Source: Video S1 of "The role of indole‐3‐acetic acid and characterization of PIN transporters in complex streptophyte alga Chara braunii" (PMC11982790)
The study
The authors apply the auxin indole-3-acetic acid (IAA) to the green alga Chara braunii and examine growth, cytoplasmic streaming and protein phosphorylation. They also characterise two of its PIN auxin-carrier homologs.

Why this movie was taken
It is the solvent control (DMSO) in a set of five streaming movies; the others show 0.1 or 1 µM IAA and 0.1 or 1 µM benzoic acid. Thallus tips bearing a whorl of branchlets were cut from 3-week-old cultures, left in their medium for 15 min to recover from cutting, then placed on a slide in a drop of Chara medium with the treatment. Filming began 1 min after treatment. The subject is the branchlet internodal cells. This is a single-panel colour view that looks like transmitted light, with no fluorescent marker mentioned. Two DMSO concentrations were used; which one is shown is not stated, nor are the strain, frame interval and scale. No clock or scale bar is visible in the supplied frames.

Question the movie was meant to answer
What does cytoplasmic streaming look like, and how fast is it, in branchlet internodal cells given solvent only?

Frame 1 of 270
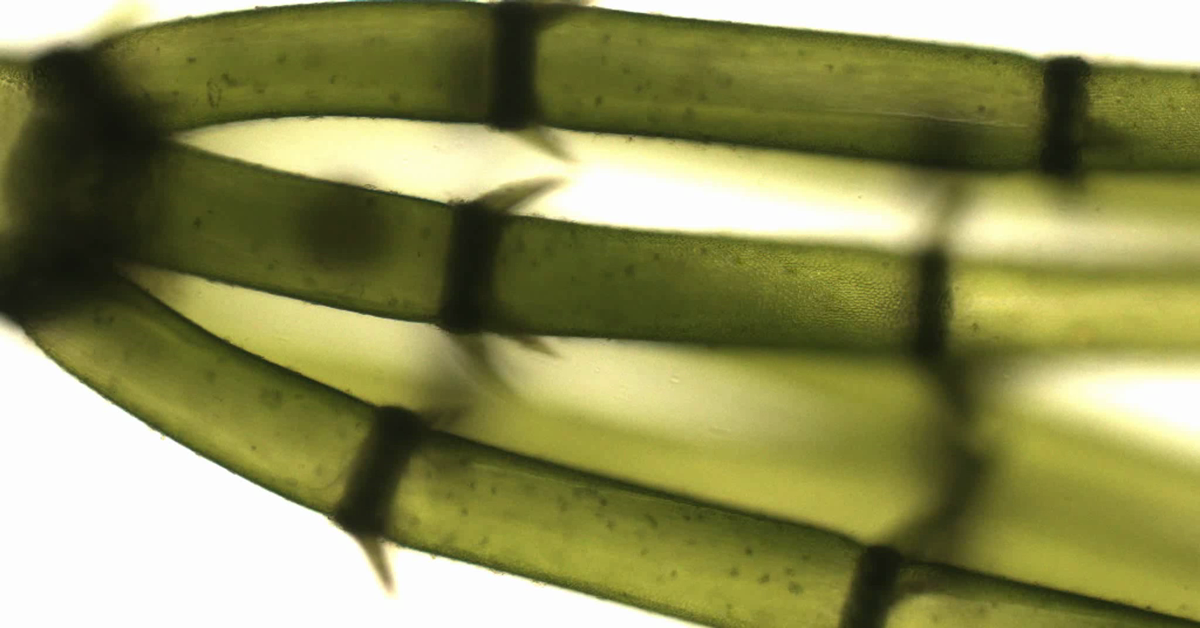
The branchlets radiate from a node of the main axis, each a chain of giant cylindrical internodal cells joined at dark, compact multicellular nodes that carry pointed bract cells. *C. braunii* lacks a cortex over these cells, so light passes through a single cell's wall, cytoplasm and large central vacuole.

In characean internodes generally, chloroplasts sit in fixed cortical files, and actin bundles run along their inner face. Myosin XI moves along these bundles and drags the endoplasm with it, up one side of the cell and down the other, with a chloroplast-free neutral line between the opposing streams. This stirs a cell too long for diffusion to serve and carries solutes toward the nodes, where plasmodesmata link neighbours. Cutting or handling can trigger an action potential whose calcium rise halts streaming, hence the 15 min recovery. This solvent control gives the baseline for judging IAA and benzoic acid.

The cells look intact and turgid, with straight or smoothly curved walls, no retracted cytoplasm and even green chloroplast cover, resolved as fine grain in the middle branchlet. The scattered dark specks are probably inclusions in the endoplasm or vacuole, though some may be attached to the wall. Those that travel will report streaming; one frame cannot show whether it is running.

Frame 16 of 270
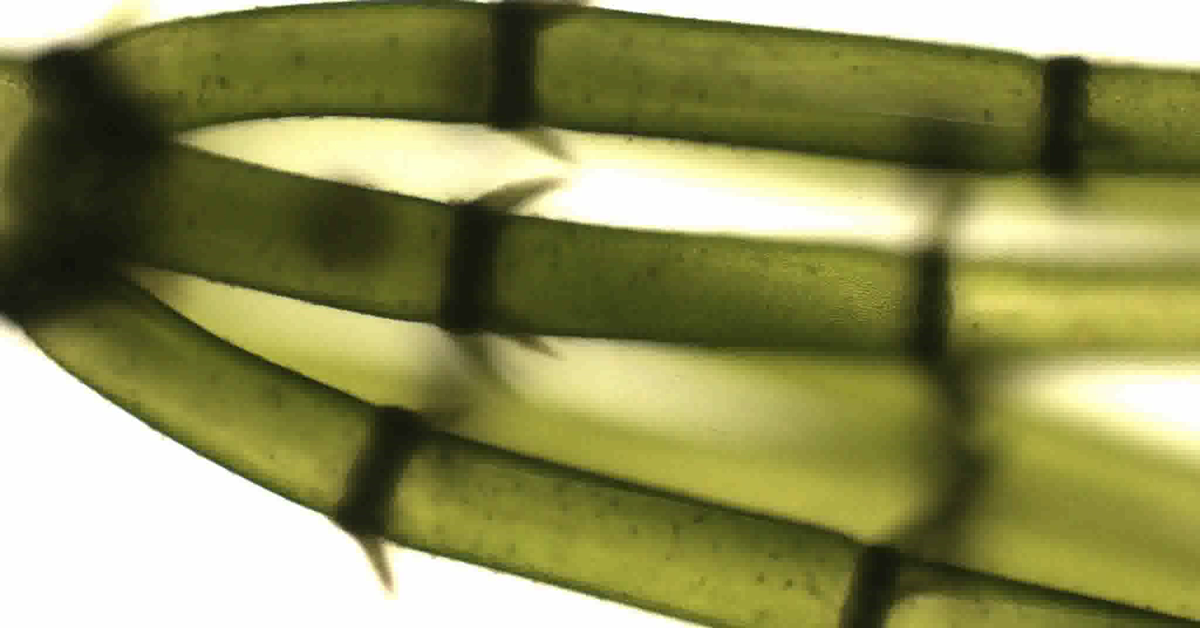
The branchlet internodal cells are streaming in both directions at once. In the lower branchlet's second cell, dark inclusions across most of its width move toward the tip by about a fifth of a cell diameter, while a few along the flank facing the middle branchlet travel back toward the main axis by about an eighth. The upper branchlet does the same, tipward on its outer flank and back along its inner one. Walls and nodes hold still, so the branchlets are not drifting.

This is the rotational loop expected when myosin XI runs along oppositely polarised actin tracks on the two sides of one cell. The middle branchlet's second cell shows only tipward flow, so its return stream is probably on the face out of focus.

The chloroplast grain near that cell's far node keeps its place, as expected for an anchored cortex outside the moving endoplasm. No action potential or cutting shock is holding these cells at a standstill. Absolute speed still needs scale and frame interval.

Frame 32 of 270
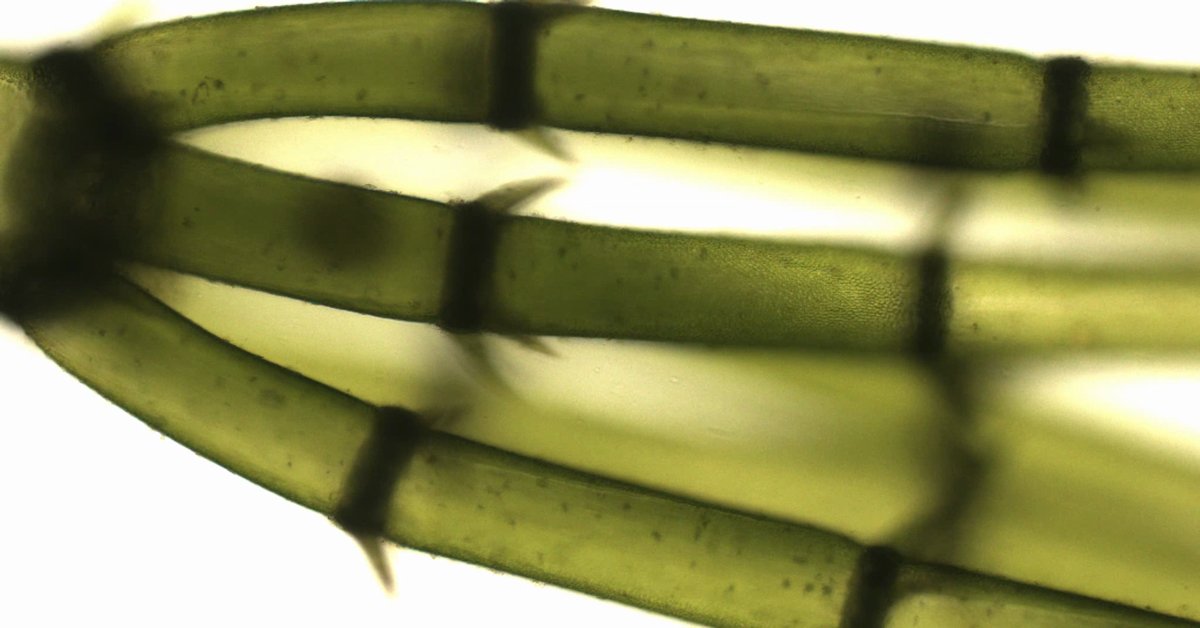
The lower branchlet's second cell is turning its stream at the far node. A loose group of inclusions closes up there because the leading ones slow and edge toward the inner flank while those behind still come on at about 0.013 cell diameters per frame. That is what flow must do where the endoplasm runs out of cell and the loop has to reverse. Along the inner flank of the same cell, other inclusions travel back toward the first node.

In the upper branchlet's second cell, inclusions move tipward on the outer side of a thin, pale lengthwise line and toward the first node on its inner side. The line therefore probably marks the neutral zone, the chloroplast-free strip that separates opposing streams in characean cells (PMC4958633). One dark speck close to its far end barely moves, as expected where the two streams cancel.

The middle branchlet's chloroplast grain stays put while inclusions pass it tipward. The solvent control shows no arrest or slowing.

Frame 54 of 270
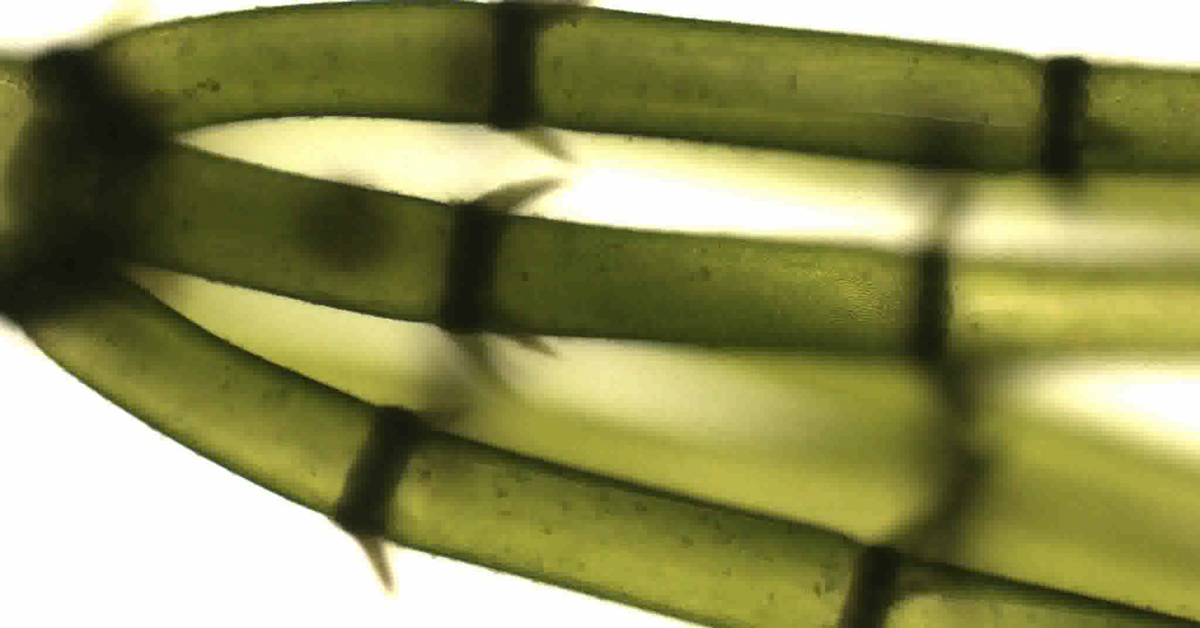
Rotational streaming continues without a stop, and both ends of the loop can be seen in the lower branchlet's second cell. The inclusions bunched at its far node shift toward the inner flank and fade into the darker corner there. At the opposite end, a small clump from the inner flank slides along the face of the first node toward the outer flank. Between the ends, tipward cargo advances by about a quarter of a cell diameter or more and returning cargo by about a sixth.

In the upper branchlet's basal cell, a ring-like cluster beside the main-axis node folds into a compact clump and edges toward that node by less than a tenth of a diameter. It is not stuck. It probably tumbles in slow sap where the streams shear past each other, since it lies between tipward and returning inclusions.

The speck beside the upper branchlet's pale line drifts slightly onto it, consistent with a neutral zone. No arrest is evident.

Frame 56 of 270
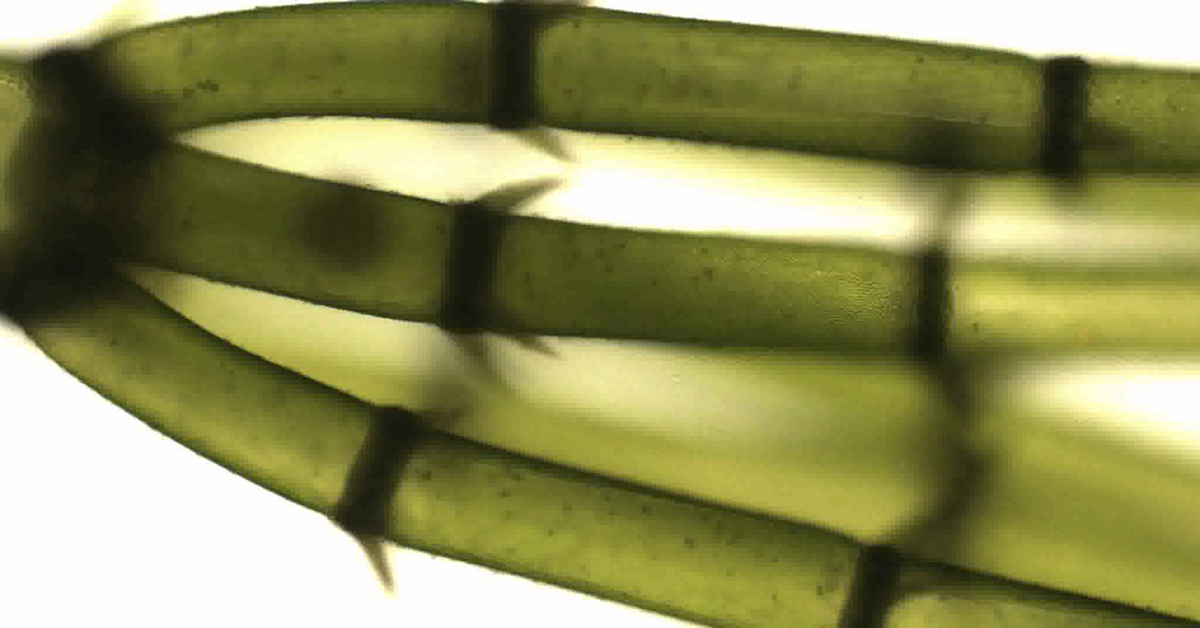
The branchlet internodal cells show almost no resolvable change over these two frame steps. In the lower branchlet's second cell and the upper branchlet's outer flank, inclusions end only about 0.03 to 0.04 of a cell diameter nearer the tip, roughly what two frames of steady streaming would give. Specks on the inner flanks end slightly closer to the main axis. The opposite signs fit the two arms of one loop, but each shift is near the limit of flicker.

The picture was almost frozen by compression just before this and is redrawn in the last frame, so part of any shift belongs to earlier frames. An apparent pause here is therefore not arrest of the endoplasm.

The folded cluster beside the main-axis node and the specks in the middle branchlet's second cell hold still, but so short a stay cannot show that they are anchored.

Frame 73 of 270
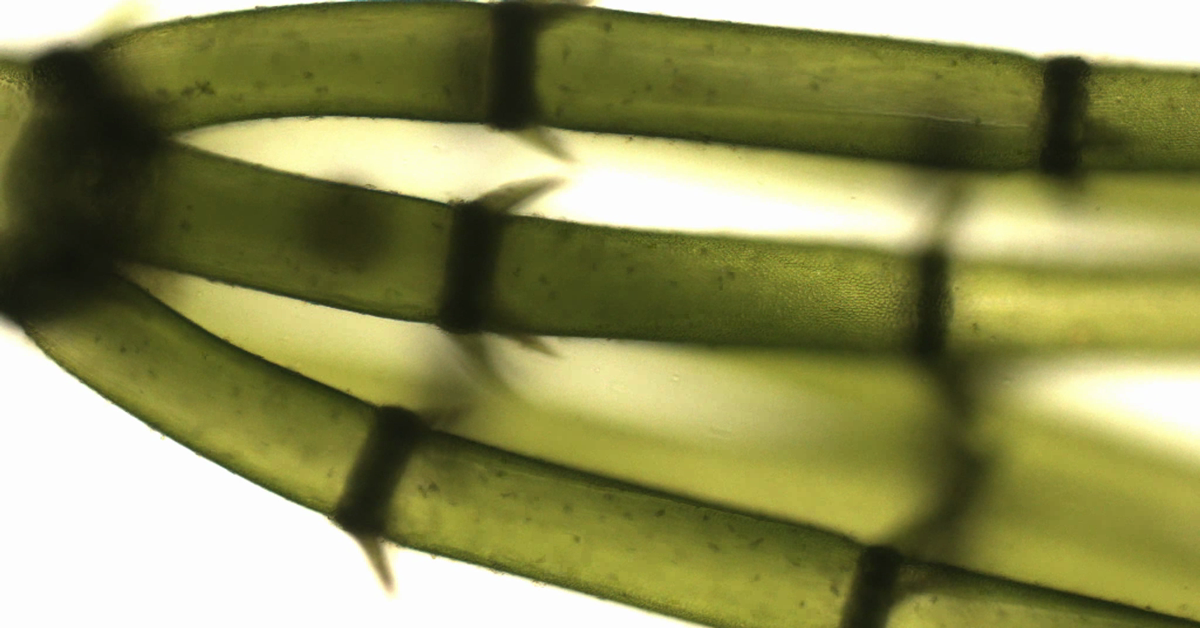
The branchlet internodal cells keep both arms of their streaming loop running. In the lower branchlet's second cell, tipward inclusions advance by about a quarter of a cell diameter while others on the inner flank return by about a sixth. The small clump just past that cell's first node hardly advances along the cell, but it has moved across the node face away from the inner flank. It is cargo rounding the cell end, not a particle lodged in the cortex.

The basal cells stream too. In the lower one, inclusions run tipward near the outer flank and back along the inner flank by about a fifth of a diameter, so successive cells of this branchlet circulate the same way round.

Slow specks are mostly those near the middle of the loop or at a cell end, where flow is weak. The cluster beside the main-axis node also changes shape as it creeps toward that node. The chloroplast grain and the pale line in the upper branchlet stay fixed, as cortical structures should.

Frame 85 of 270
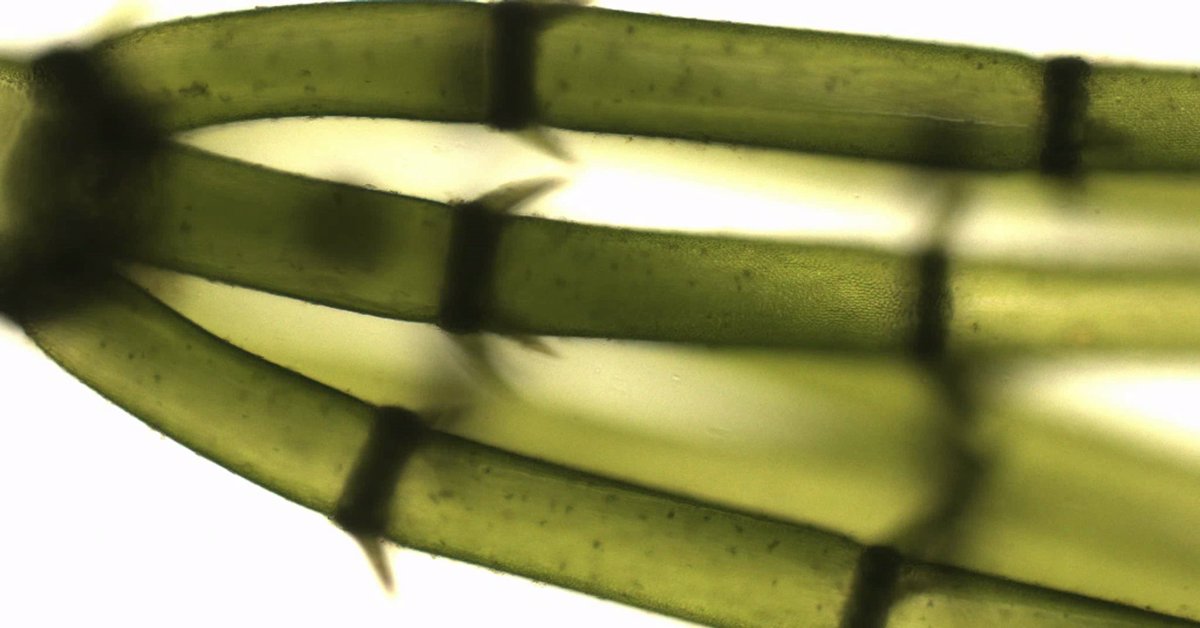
The lower branchlet's second cell now sends its clump out of the turn: having crossed the face of the first node, it starts tipward and gains about a tenth of a cell diameter, while inclusions already in the stream gain nearly twice that. It is probably picking up speed as it leaves the slow corner of the loop and joins the tipward flow.

On the inner flanks of the lower and upper branchlets, inclusions return toward the main axis by about a tenth of a diameter. In the upper branchlet, the speck on the pale line begins to slip nodeward, having earlier crept tipward on the outer side of that line. This is a reversal seen in a single particle.

Two specks near the start of the middle branchlet's second cell, which might be taken for fixed, each move tipward by about a tenth of a diameter. The chloroplast grain beyond them stays put, so the motion belongs to the contents and not the cortex. The solvent has not stopped streaming.

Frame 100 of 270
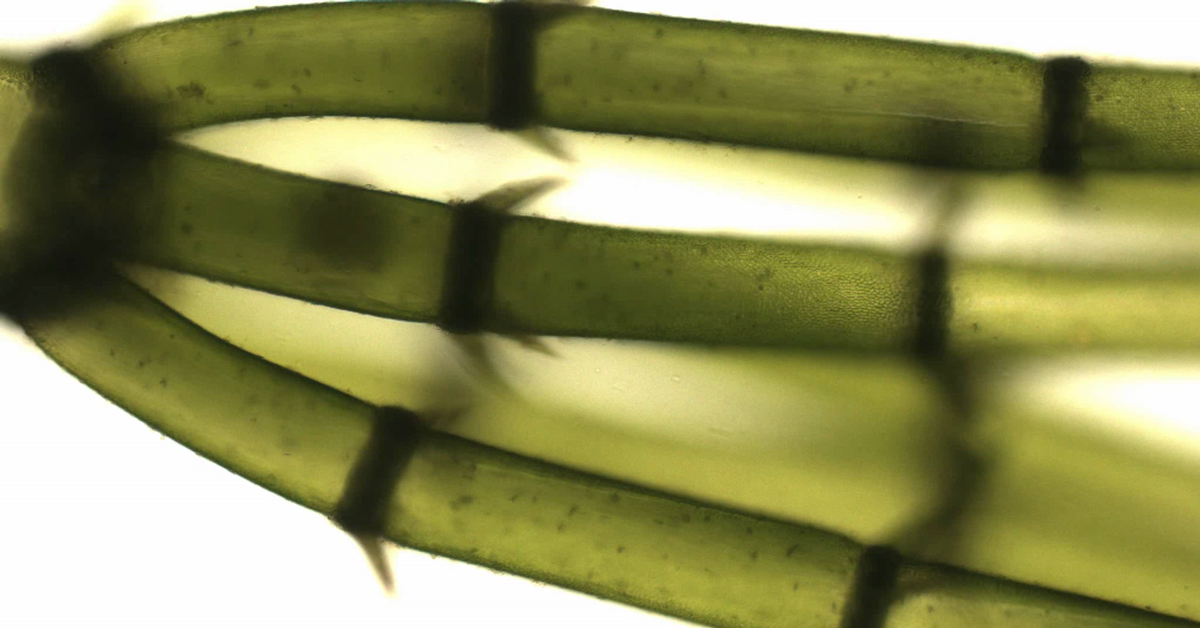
Streaming carries inclusions tipward and back at once in the outer branchlets. In the lower branchlet's second cell, the clump that rounded the first node now moves toward the far node by about a fifth of a cell diameter, and specks nearer the outer flank gain about a quarter. On the inner flank, others return by about a seventh. Flow is thus fastest toward the flank and weakens toward the reversal zone.

The middle branchlet's second cell keeps pace, with inclusions gaining about a fifth of a diameter across chloroplast grain that stays put. No return is visible there, and its return stream is probably on the face out of focus.

In the upper branchlet, the dark speck slides nodeward along the inner side of the pale line. Myosin-driven endoplasm is the likely motor at the cortex, but particles well inside the cell may ride vacuolar sap dragged along by it. The flattened cluster beside the main-axis node still creeps slowly. No arrest is seen.

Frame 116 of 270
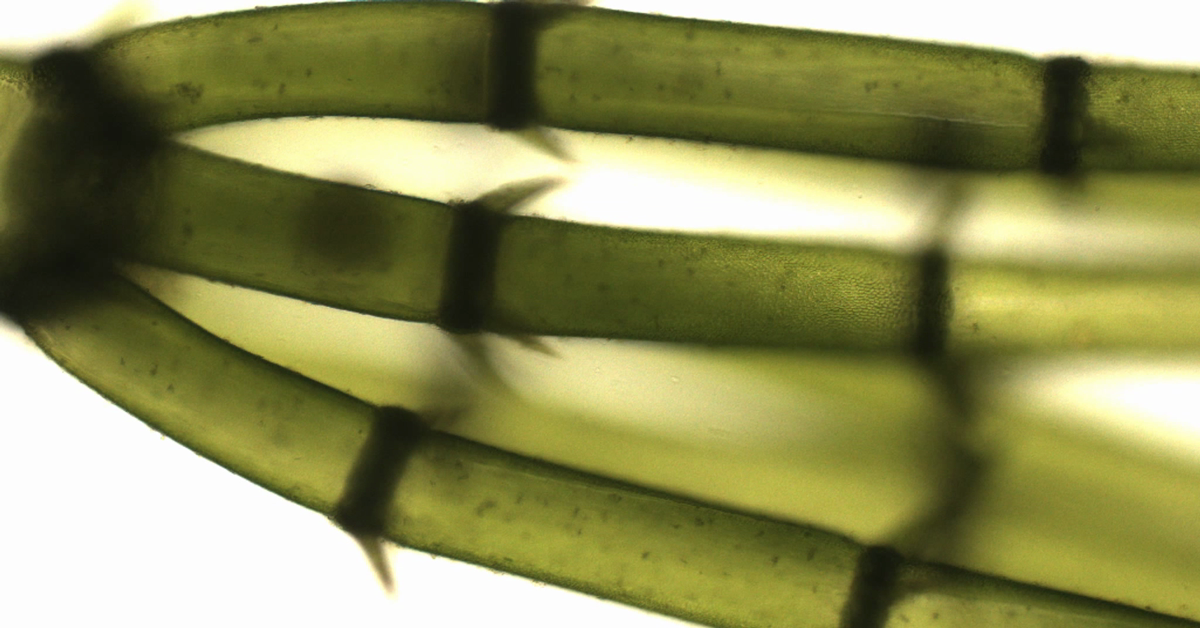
Endoplasm in the lower branchlet's second cell keeps both arms of its loop moving at a steady pace. The clump advances about a fifth of a cell diameter, as over the previous interval of nearly equal length, and specks nearer the outer flank gain about a quarter. Along the inner flank, inclusions return by about a seventh. This steadiness fits continuous myosin XI drive, whereas Brownian motion would not sort particles by flank.

The upper branchlet circulates the same way. Its outer-flank cargo gains about a fifth of a diameter, and a speck just inside the pale line falls back toward the first node by about an eighth. Opposite motion on the two sides makes a neutral line the best reading of that pale strip.

In the middle branchlet's second cell, specks near its start also move tipward, nearly as far as those in the lower branchlet, and the grain beyond stays fixed. The solvent control shows no pause or slowing.

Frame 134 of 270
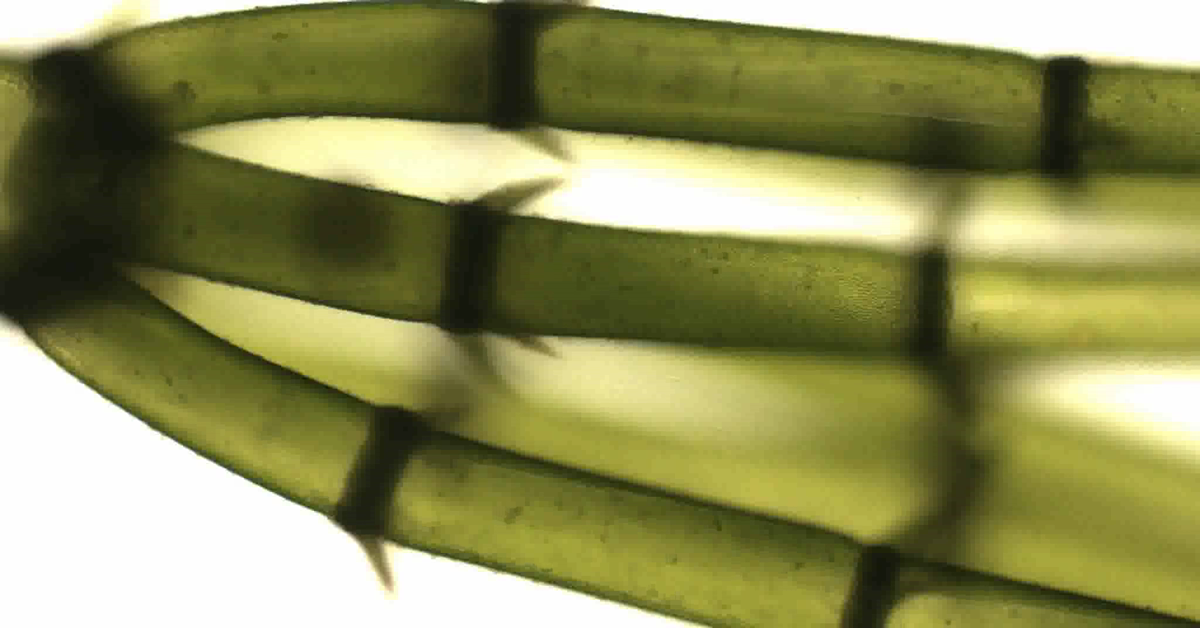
Streaming in the lower branchlet's second cell continues without a break. The clump beyond its first node advances about a quarter of a cell diameter, and an inclusion farther along keeps nearly the same lead. Over this slightly longer interval that repeats the earlier rate of about 0.013 diameters per frame, as expected if many myosin XI motors share the load along continuous actin bundles.

The return arm runs as well. In the upper branchlet's second cell, specks between the pale line and the inner wall move back toward the first node, and the basal cells show nodeward flow along their inner flanks. Particles in the medium hold still.

Specks in the middle branchlet's second cell, including those near its start, gain about a fifth to a quarter of a diameter tipward.

Fine specks vanish late in the interval, but that is compression, not cargo loss. *C. braunii* streams at about 70 µm per second in other work (PMC8872768), but these frames cannot be compared with it without scale and frame interval.

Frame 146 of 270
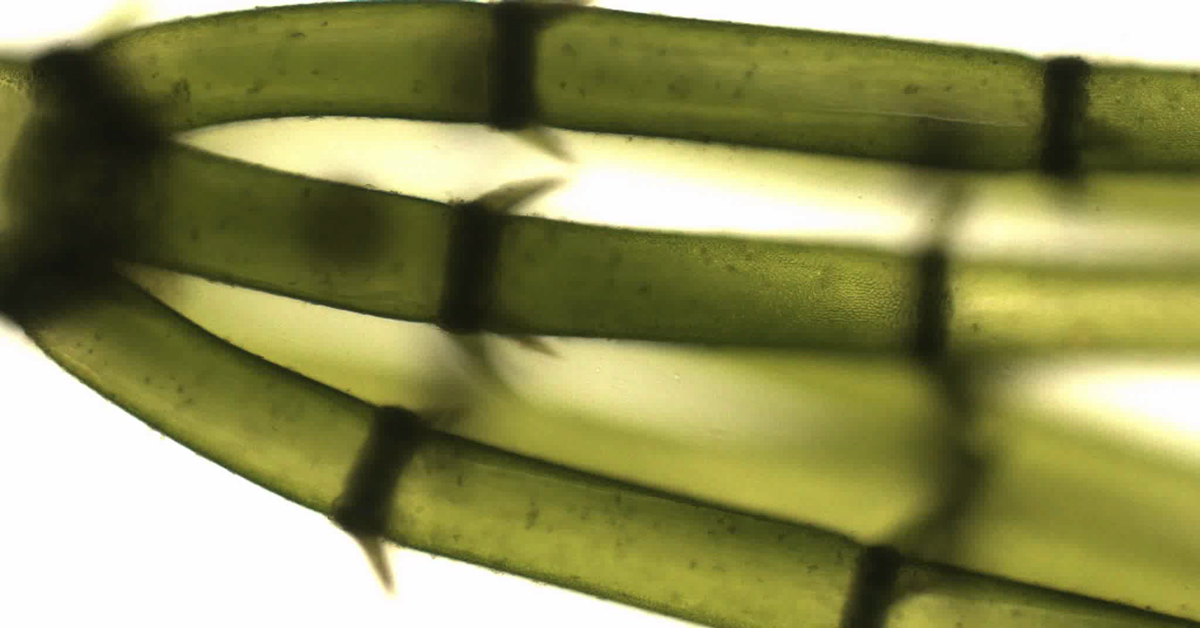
Endoplasm in the lower branchlet's second cell is still carrying inclusions tipward at the same relative pace. The clump beyond the first node advances about one-eighth of a cell diameter, and specks nearer the outer flank gain about a fifth, as the earlier rates predict for this shorter interval. Inclusions in different cells seem to hold and then jump together, which reflects compression redrawing the picture, not motors stalling.

The middle branchlet's second cell streams tipward nearly as fast, by about one-seventh of a diameter, while its chloroplast grain and particles in the medium hold still.

In the upper branchlet, a speck just inside the pale line moves back toward the first node by about a tenth, opposite to the cargo outside the line. It lies close to the reversal zone, where slow flow is expected.

The cluster beside the main-axis node has unfolded from its flattened form, so it is probably being turned over by shear between the streams. No arrest is visible in this solvent control.

